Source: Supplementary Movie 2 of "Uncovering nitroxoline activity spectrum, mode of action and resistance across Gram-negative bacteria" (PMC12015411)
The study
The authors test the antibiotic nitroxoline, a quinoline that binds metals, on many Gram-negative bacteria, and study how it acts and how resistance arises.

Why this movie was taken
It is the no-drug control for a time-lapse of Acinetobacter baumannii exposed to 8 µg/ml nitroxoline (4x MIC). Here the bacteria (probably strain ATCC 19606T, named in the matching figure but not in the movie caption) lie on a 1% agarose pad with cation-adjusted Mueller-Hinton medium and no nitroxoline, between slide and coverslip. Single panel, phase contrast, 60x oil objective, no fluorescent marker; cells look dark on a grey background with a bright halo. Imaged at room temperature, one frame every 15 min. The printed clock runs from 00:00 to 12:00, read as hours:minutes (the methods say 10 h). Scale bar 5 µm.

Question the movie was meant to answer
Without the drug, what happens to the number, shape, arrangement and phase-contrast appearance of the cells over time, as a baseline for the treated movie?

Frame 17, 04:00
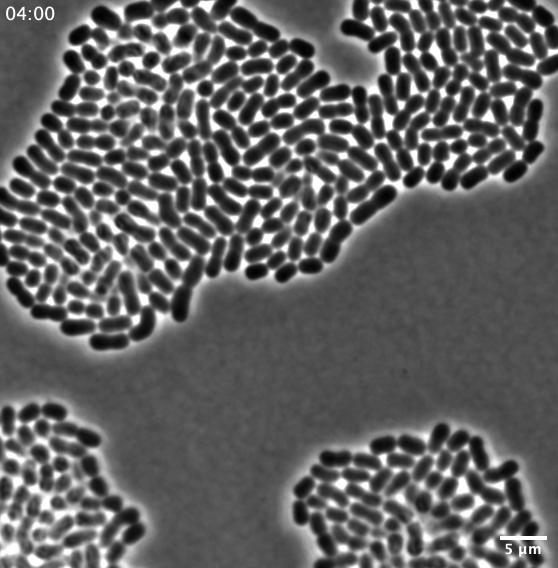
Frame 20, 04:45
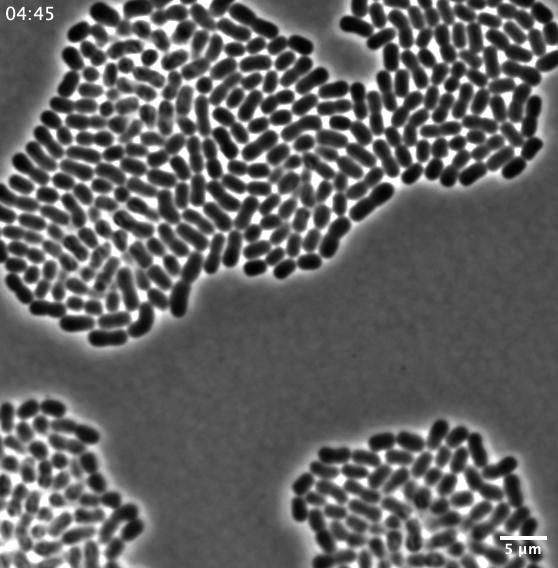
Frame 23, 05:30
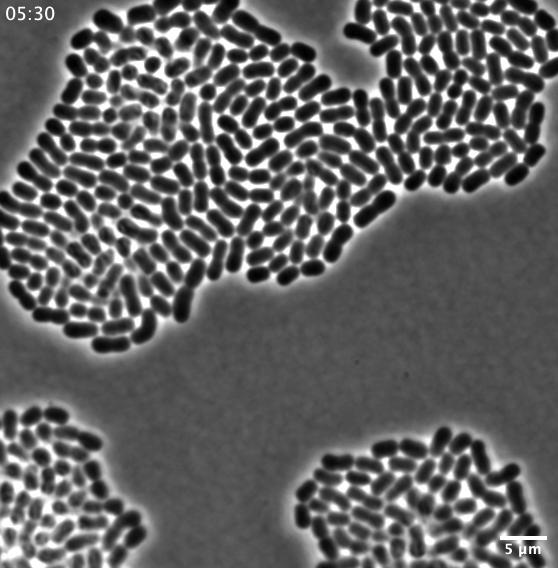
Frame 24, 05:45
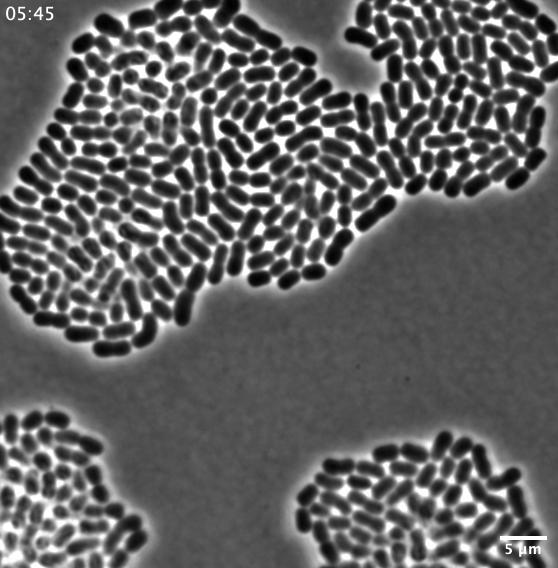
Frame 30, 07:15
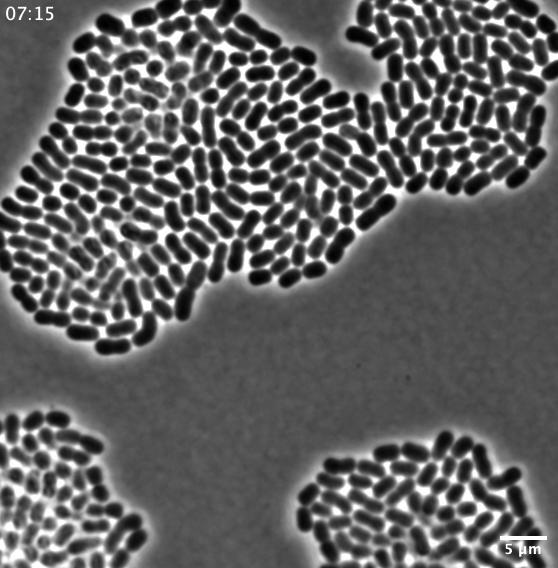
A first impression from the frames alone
Arrested cells darken one by one, about two hours after growth stopped. Frames: from 04:15 single rods become clearly darker while touching neighbours do not. The number rises to about a third by 08:00 and then levels off, while longer rods shorten without dividing. Established: phase darkness tracks dry-mass density and optical thickness, and loss of turgor relaxes the wall. Inference: each cell crosses a threshold at its own time, perhaps when stored energy or ion gradients fail, so its cytoplasm condenses. The delay after arrest and the plateau suggest a distribution of endurance times or a responsive subpopulation. Tilt, focus and pad drying remain partial explanations.

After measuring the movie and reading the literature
Stalled bacteria darken at different times, many shorten
After untreated Acinetobacter stopped growing under a sealed coverslip, 166 of 243 tracked cells darkened at widely scattered times over about six hours, 104 of those 166 were at least 5% shorter when darkest, and 87 had begun to pale again by the end.

What cannot be settled here comes first. There is one untreated field, no z-stack and no viability marker, and neither other movie can test repetition: treated cells barely grow and are already near black, and E. coli are still growing. The cause is therefore inference.

The movie was meant as a healthy baseline, but growth stops at about frame 10, printed 02:15. The slide was sealed with Valap and Acinetobacter needs oxygen, so oxygen exhaustion is a natural suspect that nothing in the movie measures.

I followed 243 cells. The first reader's observation holds: none is clearly darker at frame 18, 50 are at frame 26 and 89 (37%) at frame 32, then the count levels. The level is a balance, not a fixed subgroup. In all, 166/243 darken at some time, half-times running from about frame 21 to 41, and many later pale: 43/49 of the earliest, 32/57 of the middle and 12/60 of the latest by the end. Each event is a ramp of about two hours.

Darkening is staggered, but not fully independent. At a cell's event, 85 of 294 nearby tracked neighbours had not darkened, which a pure focus or lamp change does not explain. Yet one shared time course holds 69% of the variance, dip size is spatially clustered and onset weakly so, and the empty pad sharpens slightly. A global part is likely.

Shape changes in many of these cells. At their darkest, 104/166 are at least 5% shorter. Median width is unchanged, with wide scatter. Early darkeners shorten before late ones. But 19/48 cells that hardly darken also shorten, 40/166 darkeners end longer, the overall link is weak (rho -0.19), and a baseline-matched comparison with 14 cells was not significant.

The best reading, about even odds, is shrinkage of the cytoplasm in starved cells, amplified by gaps opening in the sheet. Starved E. coli do this, though there anaerobic medium was protective; the primary paper could not be opened. Tilt remains open. Paling could be leakage, death or rehydration. It differs from the one-frame jump of 3 of 24 treated cells or groups.

The paper reports none of it: Fig. 1f shows treated cells only and Supplementary Fig. 2b shows broth counts. What is left as new is the species, the sealed-pad setting and the per-cell timing. Decisive tests: an oxygen-permeable mount, z-stacks, a periplasmic marker and a membrane-integrity dye.

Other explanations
Optical crowding relief (about 20% as main cause): white gap area rises from 7,869 px at F20 to 12,251 at F30, when common darkening is fastest. Against: 85/294 neighbours undarkened at an event; fading with gaps still open. Likely adds to the depth.
Tilt or lifting (about 15%): predicts short and dark. Against: median lengthwise asymmetry 2.86 to 2.75, edges sharper. For: asymmetry rose >3 grey in 20/166 dippers. No z-stack, so open.
Focus drift or lamp (about 10% as main cause): pad level constant at 79-80, but pad grain rises 1.20 to 1.39 over F10-F40, sheet sharpness rises 264 to 353 from F14 to F35, and PC1 holds 69%. Against: onsets span about 20 frames and neighbours differ. A global part is not excluded. The dip-only neighbour time difference (6.4 v 6.9 frames shuffled) shows weak, not zero, coupling.
Pad drying (about 5%): predicts more synchrony.
Drug-like burst lysis: different, since 3 of 24 treated cells or cell groups jump by 34-38 grey in one frame; control fading is about 0.9 grey per frame. Only 3 two-frame rises >8 occurred in the 243 control cells.

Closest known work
Nearest opened: PMC9719910: E. coli moved to spent medium stop growing, shrink slightly, periplasmic marker gathers at the poles; with longer incubation many show cytoplasmic shrinkage and some lyse. Same: shrinkage after arrest, partly lengthwise, some later loss. Different and left as new: A. baumannii, a sealed pad, a per-cell distribution of onsets, and darken-then-pale, not found in the passages read. There, anaerobic spent medium prevented damage.
PMC8214708 (Shi 2021, starvation shrinks the cytoplasm): not openable, known only by citation; it may already contain the phase-contrast change.
PMC12706056 (opened): membrane retraction rare in E. coli transition phase, 2/3035 cells.
PMC9728487 (opened): starvation survival and ion homeostasis in E. coli.
PMC8689514 (opened): yeast shrink 25-28% on unsynchronised stationary-phase death.
PMC3869158 (opened): leaking E. coli stay phase dark under osmotic shock.
PMC3073907 (opened): sealed pads may limit aerobes.
PMC8858994 and PMC12669030: opened, no match for the terms searched.
No Acinetobacter account surfaced in 10 title/abstract searches.

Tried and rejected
Ellipse width suggested 4% widening; the edge-gradient caliper gave no median change, with wide scatter.
'Width constant in each cell' and 'most cells fade' from my first draft: withdrawn after a check. 'Independent of neighbours': narrowed to weakly coupled.
Linear drift: sigmoid rms 0.8 v linear 2.05, in 118 cells with good sigmoid fits only.
Initial length: unrelated to dip size. Rim cells dip less in grey because they start near black (18% v 80-90%), and 53% of them dip >25% in relative terms.
Lineage or sister synchrony: not done. Clock shows 12 h, Methods say 10 h; hours are as printed.

